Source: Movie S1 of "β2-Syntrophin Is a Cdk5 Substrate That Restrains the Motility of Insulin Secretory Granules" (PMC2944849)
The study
The authors work with rat insulinoma INS-1 cells and ask how β2-syntrophin, a cortical adapter protein proposed to link insulin granules to the actin cytoskeleton, affects granule behaviour and insulin secretion.

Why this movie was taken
It shows the control condition, a resting cell (0 mM glucose, 5 mM KCl) transiently expressing GFP alone, for comparison with cells expressing GFP-β2-syntrophin. Granules carry the cargo protein chromogranin B fused to mRFP1 (CgB-mRFP1). Imaging is by total internal reflection fluorescence microscopy, which shows only about the 200 nm nearest the plasma membrane, at 37°C. Left panel: merge (GFP green, granules red) with the automated tracking drawn on top; middle: GFP alone; right: mRFP1 alone. The paper gives 0.14 s per acquired frame; the printed clock runs from 0 to about 2 min 35 s. Scale bar 5 µm.

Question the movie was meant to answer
How are granules near the plasma membrane distributed in a resting control cell, and how, if at all, do they move over time?

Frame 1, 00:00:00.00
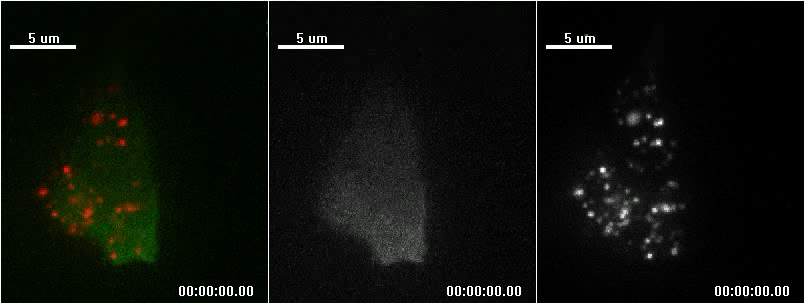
In this INS-1 cell, secretory granules sit just beneath the plasma membrane adhering to the coverslip, where a cortical actin mesh can both hold them back and help position them for release. CgB-mRFP1 marks the granule cargo, so each spot is a granule or an unresolved group within about 200 nm of the membrane. In earlier work, β2-syntrophin was found to bind the granule membrane protein ICA512/IA-2 and, through utrophin, was linked to actin, suggesting an adjustable tether. This cell carries only free GFP plus its own syntrophin, so it gives the baseline mobility.

Without glucose and at 5 mM KCl, KATP channels should keep the cell polarised and calcium low, so little exocytosis is expected.

The cell already holds several dozen granules at its cortex, unevenly spread: they crowd along one flank of the footprint and are sparser along the opposite straight edge. Flank granules lie outside the GFP edge, so the two channels are probably offset by nearly a micrometre, which exaggerates the bare strip along the straight edge. GFP is diffuse and not concentrated on granules, as expected for a soluble protein. Spot brightness varies, probably through differences in depth and cargo load. One body in the upper group is almost a micrometre wide, too broad for a single granule, so it is probably a group. One frame cannot tell tethered granules from mobile ones.

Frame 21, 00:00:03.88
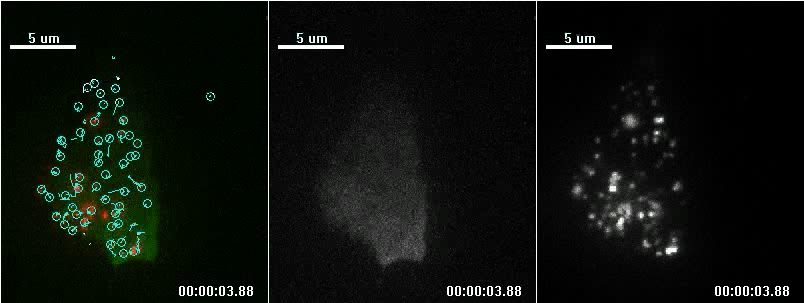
Even at rest, the cell's cortical granule pool is a mixture: most granules are confined, while a minority travel. In under four seconds most tracked granules only jitter within a fraction of a micrometre, as expected if they are tethered or caged in the actin mesh. A few, mainly in the middle of the footprint and along the crowded flank, leave straighter tracks of about a micrometre. That is fast enough to suggest motor transport, probably by kinesin on microtubules or myosin on actin, though tracks this short cannot exclude diffusion.

At the notched end of the footprint, beside the straight edge (called basal here, and the opposite tapering end the apex, as labels for the footprint and not for cell polarity), one of two bright granules fades from its place while the other brightens and broadens into a cluster. This could be a sideways move to join its neighbour, or granules changing depth in the evanescent field; nothing shows it is exocytosis. The GFP footprint keeps its outline, so these movements occur within a stable cell. The lone track outside the cell is probably a false detection.

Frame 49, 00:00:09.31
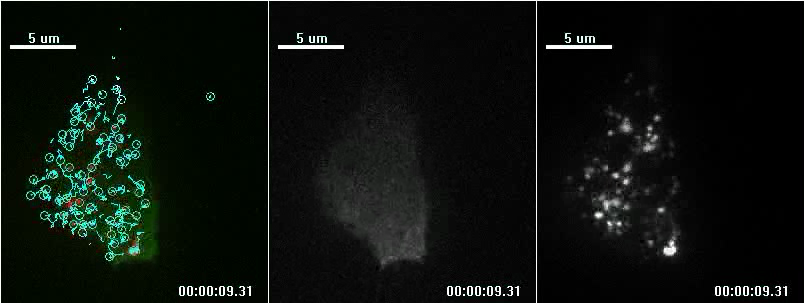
The resting cell keeps reshuffling its cortical granules with no secretory stimulus, so confinement here looks leaky and partly temporary. Many granules still jitter in place, but others change neighbours within seconds: bright granules between the crowded flank and the straight edge thin out, probably by moving sideways or sinking deeper. The overlay still shows the paths of the preceding seconds, so its growing density is not a rise in mobility.

Around 8.5 s, several granule spots line up obliquely between the upper group and the cell centre, and a tracked path of roughly 1.5-2 µm appears along this line. The line has largely broken up by 9.3 s. Such brief, directed alignment suggests motor-driven travel along a microtubule, though neither filaments nor motors are labelled and neighbouring granules could be mislinked.

The basal cluster stays compact and bright, consistent with local trapping and arguing against its release. GFP dims by roughly a tenth over the lower half, yet the flank margin advances by about 0.3-0.4 µm and brightens for a few seconds. So uneven a change fits the cell shifting its contact with the coverslip better than bleaching alone.

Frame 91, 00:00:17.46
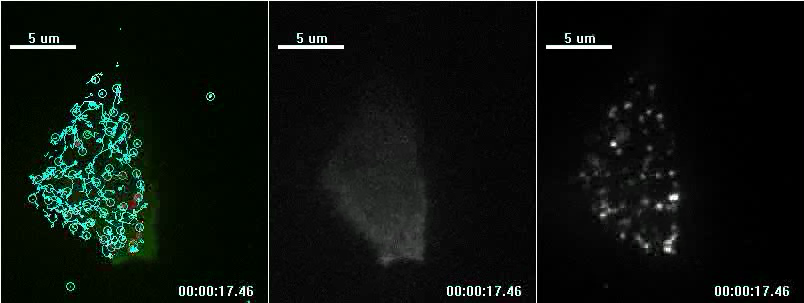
The resting cell is redistributing its cortical granules: the once-crowded flank thins while granules gather along the formerly sparse straight edge. Between about 12 and 15 s, one or more granules just inside that edge seem to shift outward by roughly a micrometre, and a bright group forms there that is still present at 17.5 s, though smaller and partly resolved into separate spots. Its persistence suggests capture at the edge, probably after short motor-driven or diffusive moves, although granules rising from deeper cytoplasm could contribute. The flank granules need not be its source, since sinking and bleaching would also dim them.

The basal cluster, stable until about 15 s, then loosens into several dimmer spots along the edge, so the trapping I inferred earlier is reversible. Its gradual break-up looks like granules separating or changing depth, and gives no clear sign of exocytosis.

GFP shows the lower flank margin drawing back by nearly a micrometre over this interval, while the straight edge does not move. Local retraction may therefore help empty the flank, either by carrying granules inward or by lifting that membrane out of the evanescent field, but it cannot explain the gathering at the straight edge.

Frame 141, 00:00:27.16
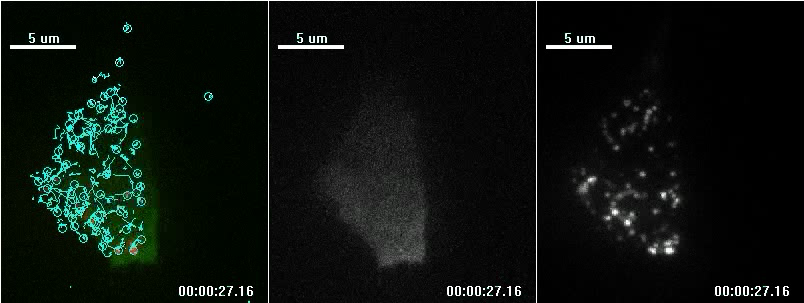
The resting cell keeps forming and dissolving local granule clusters, so the shift toward the straight edge I described looks like a fluctuation rather than lasting redistribution. On the opposite flank a bright clump appears within less than half a second at about 20.2 s, then slides outward some 1.3 µm by 21.7 s, close to 0.9 µm/s, and stops near the flank corner. A jump in brightness followed by a directed slide suggests granules rising to the membrane and being carried together, probably by motors. From about 22 s the clump dims to a single granule that keeps its place to the end. Its partners probably separated or sank; the surviving granule gives no clear sign of exocytosis, although single fusion events could be missed.

The basal cluster also reassembles, becoming bright by about 23-24 s and staying so. Its return to the same place suggests a favoured capture site, perhaps local actin or microtubule ends. By 27 s the granules form upper and lower groups separated by a sparse band, while diffuse GFP still spans the footprint, so the gap is not simply lost adhesion.

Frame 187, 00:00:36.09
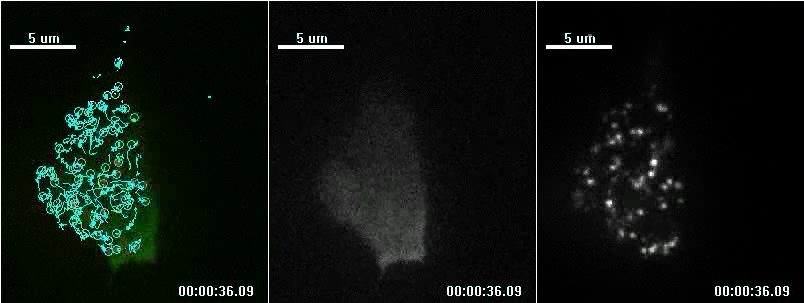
The resting cell's granules now mix across the sparse band, joining the upper and lower groups, so that gap was transient and not a fixed barrier. Around 30 s, several granules line up across mid-cell, at right angles to the straight edge, in a row of roughly 2 µm beside long tracks of similar direction. The row breaks up within about 1.5 s while a bright spot remains at the edge. This second brief alignment strengthens the case for travel along a shared filament, probably a microtubule, although chance alignment or mislinked tracks remain possible.

The basal cluster holds until about 32 s, then separates over the next few seconds into dimmer granules strung along the basal margin. They seem to lose their grouping but stay near the edge, suggesting weak, reversible capture; the gradual dispersal gives no clear sign of exocytosis.

GFP shows a small projection growing from a basal corner, and the lower flank margin regains about half of the micrometre it had given up, while the rest of the footprint stays largely stable.

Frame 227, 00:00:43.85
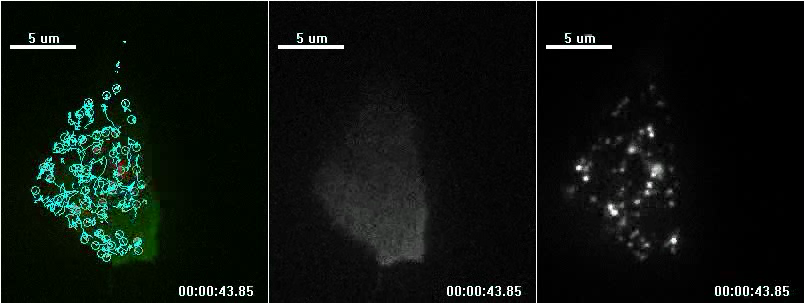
The resting cell keeps assembling granule clusters at several cortical sites, so the basal corner is not its only capture point. The basal granules regroup into a compact bright cluster by about 39 s, then shrink to essentially one bright spot by 43.9 s while dimmer granules remain along the margin. This second return to the same corner supports a recurring, weak capture site, probably set by local cytoskeleton.

Inside the straight edge, where two bright granules briefly sit side by side at about 37 s, a diffuse patch becomes visible at about 41.5 s, drifts roughly a micrometre inward and brightens into a larger cluster by 42.7-43 s, where it stays. A body that travels and sharpens as it brightens is best explained by several granules moving together and rising toward the membrane; a fusion cloud would start bright, spread and vanish. Other bright groups form along the flank, while granules toward the narrow apex dim or become sparse.

The basal GFP projection thins to a faint strand, as a retracting protrusion would.

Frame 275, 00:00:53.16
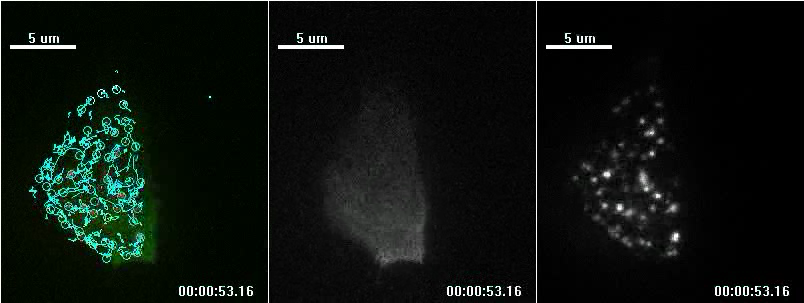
The resting cell condenses its granules into a larger transient assembly, then spreads them out again. The group inside the straight edge persists until about 45 s. By 47 s bright granules form a connected chain through the upper mid-cell, several times longer than a single granule. Over the next few seconds it breaks into separate spots, and a shorter row reappears at about 51.6 s. The group thus outlasted any brief fusion cloud and resolved into granules, favouring convergence over exocytosis. Recruitment along shared filaments probably explains the chain, though changes in depth could contribute.

The basal cluster stretches, separates into dim granules by 48.5 s, and is compact and bright again by 53 s, a further return to that capture site. The bright flank granules fade late, while granules become more evenly spread elsewhere. A new curved track of about 2 µm suggests fast transport or mislinked neighbours. The basal GFP projection remains faintly visible to about 50 s.

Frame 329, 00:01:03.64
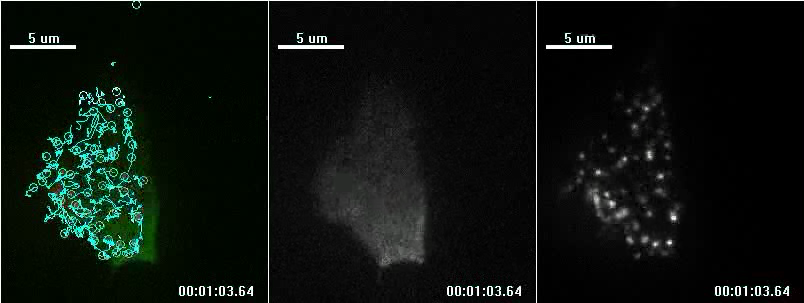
The resting cell moves granules both into and out of clusters. One granule leaves the basal capture site in a fast hop: until 56.3 s it sits in the cluster, by about 57 s it has moved roughly a micrometre up along the straight edge, matched by a straight track, and it then stays within about 0.3 µm to the end. More than 1 µm/s, followed by an immediate hold, suggests brief motor transport, probably on a microtubule running along the edge, and recapture. Other granules remain in the basal cluster or spread along the margin, so this dispersal is at least partly lateral rather than loss by fusion.

Granules also gather on the opposite flank by 58 s, blur by 60 s, tighten again at 62 s and stretch into a curved row by 63.6 s. GFP shows this flank bulging outward by about half a micrometre, so local spreading or closer adhesion may help expose or admit granules there. The basal GFP projection is clear again near 56.7 s.

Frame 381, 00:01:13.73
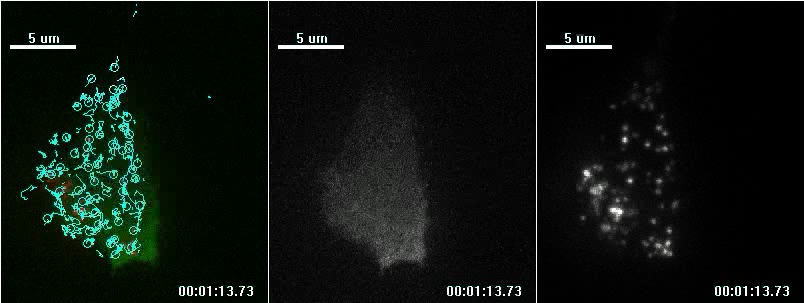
The resting cell again holds granules at two favoured cortical sites, and their number and brightness at each site fluctuate within seconds. The curved flank row breaks into shifting groups by about 67 s. One then tightens into a bright cluster that stays in nearly the same place from about 69 s to the end, and a second gathers closer to the flank margin from about 72 s. Such persistence favours local trapping, probably in cortical actin, over a fusion cloud; granules could arrive sideways or rise from below.

At the basal corner, granules brighten together around 69-71 s, then resolve into several separate spots, another cycle of weak capture. The granule that climbed the straight edge loses its brightness within about 1.5-3 s, so its pause there was brief; it may have sunk, moved or been lost by fusion.

The GFP flank bulge flattens slightly while granules keep clustering there, which weakens my suggestion that spreading admits them. The basal projection shortens.

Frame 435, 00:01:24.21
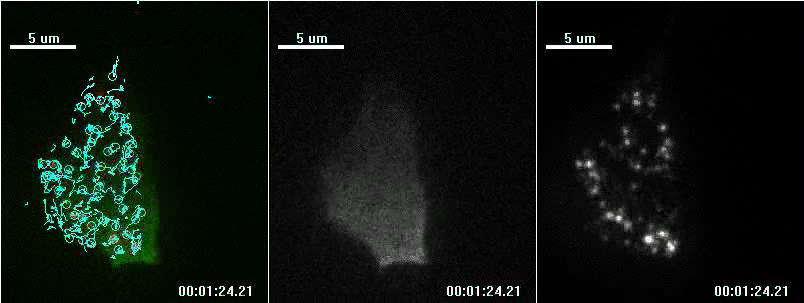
The resting cell loosens one flank assembly without releasing its core, and shifts its bright granules toward the margins of its lower half. The bright flank cluster opens at about 74 s, but its two brightest granules stay side by side within about half a micrometre of the same site until the end, joined at times by a third. The cluster is therefore an association of granules at a place that can hold some of them for ten seconds or more, probably through cortical actin, rather than a trap that empties within seconds.

The basal capture site refills from about 77 s and extends inward along the basal margin by about 80 s, forming bright groups that persist to the end. By 84 s granules outline an arc from the flank to the basal corner, leaving the lower centre sparse although GFP still fills it. Lateral movement, or central granules sinking, could explain this; nothing clearly shows fusion. A small group near the apex also brightens late.

The basal projection disappears as the notched GFP margin straightens, probably through local edge remodelling, while most of the footprint holds its shape.

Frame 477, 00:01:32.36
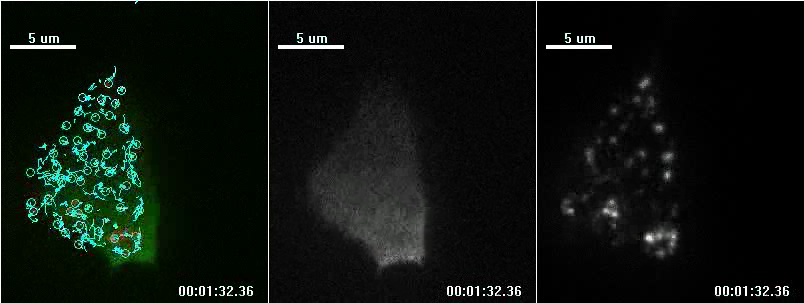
The resting cell extends its flank against the coverslip, and granules occupy the margin. The GFP edge advances roughly 1 µm, fairly steadily, and GFP brightens by about 15% along the flank and toward the apex but much less in the interior. Dim granules are tracked at the margin by 87 s, and a bright group stands there by 92 s. This modestly revives my idea that spreading, probably actin-driven, makes room for granules, although the margin could also simply press closer and bring more cytoplasm into the evanescent field.

The upper flank granules scatter by 87 s. The lower flank granules, still at the site they have held, form a short row of three until about 88 s, contract to mainly one bright spot by 91 s, then show several close granules again in nearly the same place. The basal assembly persists and by 91 s forms a ring about 2.5 µm wide around a dim centre, perhaps held around a local obstacle. It keeps its resolved granules, so nothing clearly indicates fusion. The basal projection re-extends by about 87 s.

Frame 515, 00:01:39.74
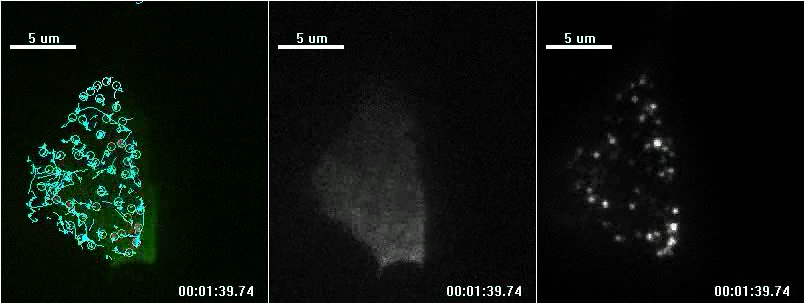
The resting cell now disperses its large assemblies and withdraws the flank it had just spread, while one granule makes a fast run. From about 93.9 to 95.1 s a granule below the apex brightens while moving some 2 µm toward the straight edge, close to 2 µm/s, which fits microtubule transport. It is gone by 95.5 s; the longer overlay arc continues through dim granules already there. A bright spot appears abruptly nearly 2 µm further on at 97 s and then stays, perhaps the same granule returning to the membrane and newly caught. Another track runs about 1.8 µm along the straight edge above the basal site, where a granule appears by 94.7 s and remains.

The flank margin group disappears by about 95 s as a blurred oblique row of about 2 µm forms further inside, lasts some 2-3 s, then breaks into single granules. The GFP flank margin draws back about 0.6 µm only after 97 s, so the granules left first. GFP falls by roughly a sixth across the footprint from about 95 s, as if the cell retracts and loosens its contact slightly, though a focus change could contribute.

The basal ring condenses into the corner by about 97 s, then opens into a line of spots along the edge, which weakens my idea of a fixed obstacle at its centre. There is no clear sign of exocytosis.

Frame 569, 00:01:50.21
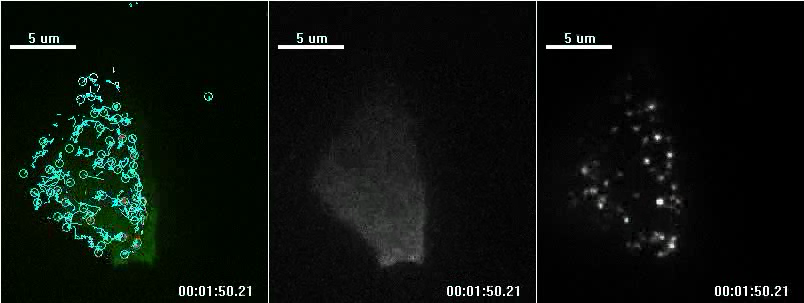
The resting cell keeps its granules mostly around the periphery, with a sparse patch in the middle of the footprint, and at several sites holds them for many seconds. The granule that appeared at 97 s stays within about half a micrometre for the whole interval. Two further bright granules arrive abruptly, each within less than half a second: one in mid-cell at about 101.3 s, which closes from about 2.4 to 1.2 µm of the first by 104.8 s without merging, and one on the lower flank at about 102.8 s, which then holds within a few tenths of a micrometre for most of the interval and is still there at its end. Sudden arrival followed by immobility fits granules coming up from deeper cytoplasm and being tethered at the membrane, although a very fast lateral move between frames cannot be excluded.

The basal cluster condenses by 101.7 s and spreads by 106.7 s, when granules string along several micrometres of the straight edge. It is bright again by 108.7 s, another cycle of weak, reversible capture. Nothing clearly shows exocytosis.

GFP still fills the sparse centre, so adhesion is not lost there. The basal projection shortens as its notch flattens, another local edge adjustment.

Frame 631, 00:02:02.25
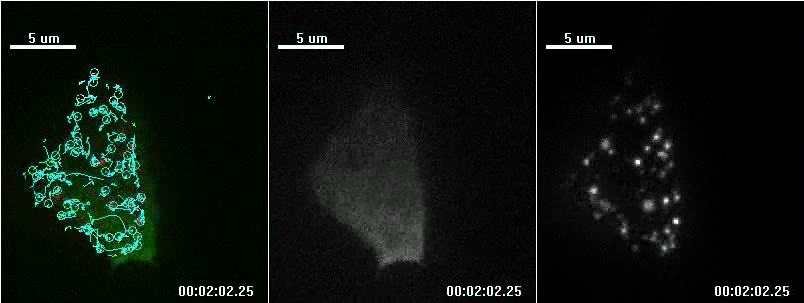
The resting cell shows one granule switching from tethering to transport. The bright granule that has sat on the lower flank for about 12 s leaves at about 115 s, draws a smooth arc of about 3 µm in roughly 1.5 s toward the straight edge, and stops near the basal site, where it stays for seconds. It is visible at every step, so mislinking is unlikely; about 2 µm/s along a curve fits a motor on a microtubule taking over from a tether. In the opposite direction, an overlay track of more than 3 µm grows from mid-cell toward the flank by 112 s, but its granule is too faint to confirm.

Another bright granule just inside the straight edge, held since about 108 s, is joined by neighbours near 114-116 s, and the group later loosens. A broad, blurred spot beside it at 121-122 s could be clustered granules. On the lower flank a bright group gathers by 112 s, brightens to about 120 s, then gives way to a dim streak between 121.5 and 122.3 s. Local signal falls by more than half, but much of it remains nearby, so dispersal or sinking is likelier than fusion, which cannot be excluded. The basal cluster again opens into a string.

GFP shows the basal margin curving inward between two corners, as an edge does under tension between adhesions.

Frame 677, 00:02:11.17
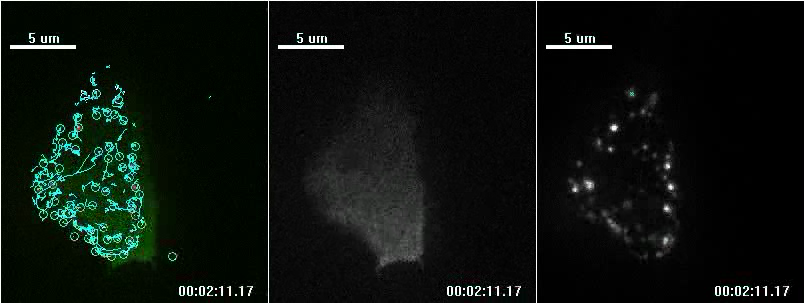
The resting cell again moves granules outward and leaves its centre sparse. As the interval opens, a bright granule crosses from the upper mid-cell toward the flank, at three successive positions spanning about 2.7 µm in 0.8 s, dimming as it goes, with a track along its path. More than 3 µm/s is well above the 1.2 µm/s typical of directed runs in resting INS-1 cells [PMC4195697], so it may be an unusually fast microtubule run or different granules linked as one.

The broad spot seen at 122 s stays, about a micrometre wide, until about 129 s with one brief dip, too long for a fusion cloud, so it was more likely several granules held together. At 129.6 s it merges with a neighbour into a streak and dims, and from 131 s a faint body remains nearby. The granules probably separated and sank rather than fused.

Granules remain captured at the margins: they form a spaced row along the straight edge, regroup at the basal corner from about 128 s, and one bright spot holds on the upper flank at the end. GFP persists across most of the centre, so granule loss there is not general detachment. The lower flank margin advances by about half a micrometre and the basal notch flattens, further local edge remodelling.

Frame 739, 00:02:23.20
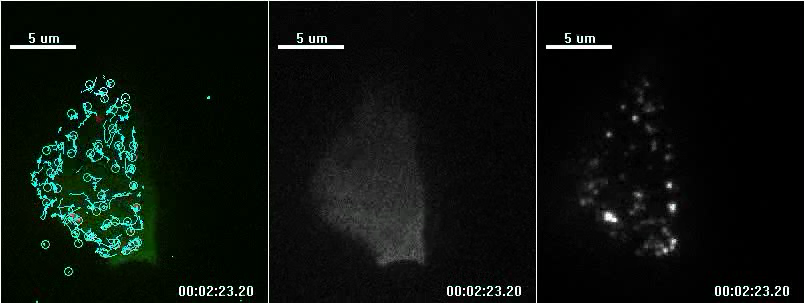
The resting cell begins refilling its sparse centre while holding two edge granules unusually firmly. A pair about 1.8 µm apart on the straight edge keeps its positions within about half a micrometre for the full 12 s, as expected for tethering, probably to cortical actin, though similar granules exchanging at the same sites cannot be excluded.

Near the middle of the lower half, a faint body drifts in from the flank side, flickers, becomes bright at about 137.8 s and holds until 141 s before dimming. Granules probably stayed close to this place and moved in depth, so the centre can trap granules too, which weakens my suggestion that it is rarely occupied. A faint streak and a track of about 2 µm link this spot to the straight edge between 137.4 and 138.9 s, which fits microtubule transport if it is not a mislink.

In the upper mid-cell, a bright granule appears at 137 s, moves about 1.2 µm inward by 138.5 s, reverses and returns by 140.5 s, then is gone within half a second. Reversal along one path suggests a tug-of-war between opposed motors or a switch of track; its sudden loss could be sinking or fusion.

Basal granules brighten at 133 and 139 s, then spread into separate spots. A bright lower-flank group appears only between 141 and 143 s. The GFP flank draws in slightly and the basal projection shortens.

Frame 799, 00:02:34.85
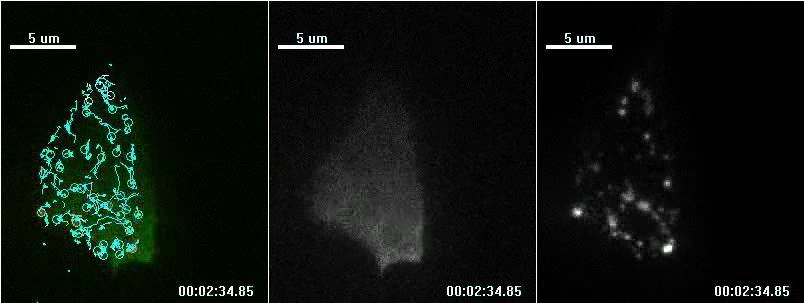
The resting cell ends the recording with short holds and moves still alternating. A bright clump near the apex splits at about 145.5 s; one part moves some 1.2 µm inward by 147.5 s, along much the same path as the earlier reversing granule, which suggests a shared track. It then loses most of its brightness within half a second, leaving a dim granule in place, as an oblique row of dim spots lines up toward a neighbour that was already there. Granules dispersing or sinking would explain this, but fusion of one of them cannot be excluded. Another run of over 2 µm appears parallel to the straight edge by 145 s.

The lower-flank group loosens by about 149 s; a bright group at the outer margin by 151 s shrinks to one spot. The basal granules condense by 146-147 s and stay compact, one of their longer holds. By 153-155 s granules outline a larger ring, over 3 µm wide, whose centre lies well inward of the earlier one, so it does not support a fixed obstacle there. The straight-edge pair also gives way: the upper granule slides about a micrometre off at about 145 s and the lower dims by 147 s.

The basal projection re-extends. Across the recording, this control cell's cortical pool is patchy and continually exchanged, with no clear exocytosis.

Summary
This resting INS-1 cell keeps a cortical pool of some 40-50 resolvable CgB-mRFP1 granules that alternate between capture and transport. Over about four seconds most linked spots move less than half a micrometre and roughly one in six to nine moves more than a micrometre, some by mislinking. Slow movers may be tethered or caged in cortical actin, perhaps partly through endogenous syntrophin; neither is labelled. The clearest runs cover 1-3 µm at about 1-2 µm/s (20-22, 56-57, 94-95 and 115-116 s), probably on microtubules. In other resting INS-1 cells, most granules moved in a diffusive-like way and 12% made directed runs, at 1.2 µm/s [PMC4195697]. Speeds here use the printed clock; at the paper's 0.14 s per frame they would be about 40% higher.

Captured granules form clusters that last seconds to tens of seconds. The basal corner fills and empties repeatedly (bright near 5-15, 24-31, 39, 80-85, 94-97 and 146-155 s), and a lower-flank site keeps granules from about 69 to 92 s. By about 85 s granules lie mostly at the periphery around a sparse centre that later partly refills. Free GFP stays diffuse. The flank margin retracts and re-advances by up to a micrometre, most clearly spreading at 85-93 s and withdrawing at 97-101 s. Bright spots appear abruptly at least as often as they vanish abruptly, so sudden losses need not mean exocytosis, and none is clearly visible, consistent with low calcium at rest.

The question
Granules in this control cell are spread unevenly beneath the membrane as single spots and changing clusters, increasingly near the margins. The frames at 0, 27, 74, 110 and 155 s show five different arrangements. Most granules are locally confined, some make directed runs, and at least one clearly switches from holding to running and back to holding.

The movie answers the question partly. Patchiness and continual exchange are clear, but many automated tracks link crowded, similar spots, and depth changes can mimic arrival or loss. It is one control cell. In the companion cell expressing GFP-β2-syntrophin, the same rough measure gives smaller four-second displacements (median about 0.25-0.3 µm against 0.34-0.45 µm here), in the direction expected if β2-syntrophin restrains granules, but one cell each, with different granule crowding, cannot establish that.

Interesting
1. The basal corner regains a granule cluster many times. It could be a capture site built from local actin, adhesions or microtubule ends. I am confident of the recurrence, not the cause. Image granules with LifeAct, paxillin or EB3, then disrupt actin or microtubules separately.

2. One granule arrives abruptly on the lower flank at 102.8 s, stays for 12 s, then runs about 3 µm in 1.5 s and stops again. This suggests a handover from tether to microtubule motor and back. I am confident of the sequence, since the spot is bright and isolated for most of it, but not of the molecules. Image faster with labelled microtubules, and deplete myosin Va, kinesin-1 or β2-syntrophin to see which changes the waiting time.

3. A spot on the upper flank less than a micrometre wide is almost never entered by a bright granule in the whole recording, and allowing for the channel offset it matches a small dip in GFP. A vacuole, an organelle pressed on the membrane or a patch lifted off the glass could explain it. Confidence in the exclusion is fairly high, in its identity low. Image a membrane marker, ER and membrane-to-glass distance. The wider sparse centre and the rings at 91 and 153-155 s have different positions and may be chance; compare them with simulated random placement.

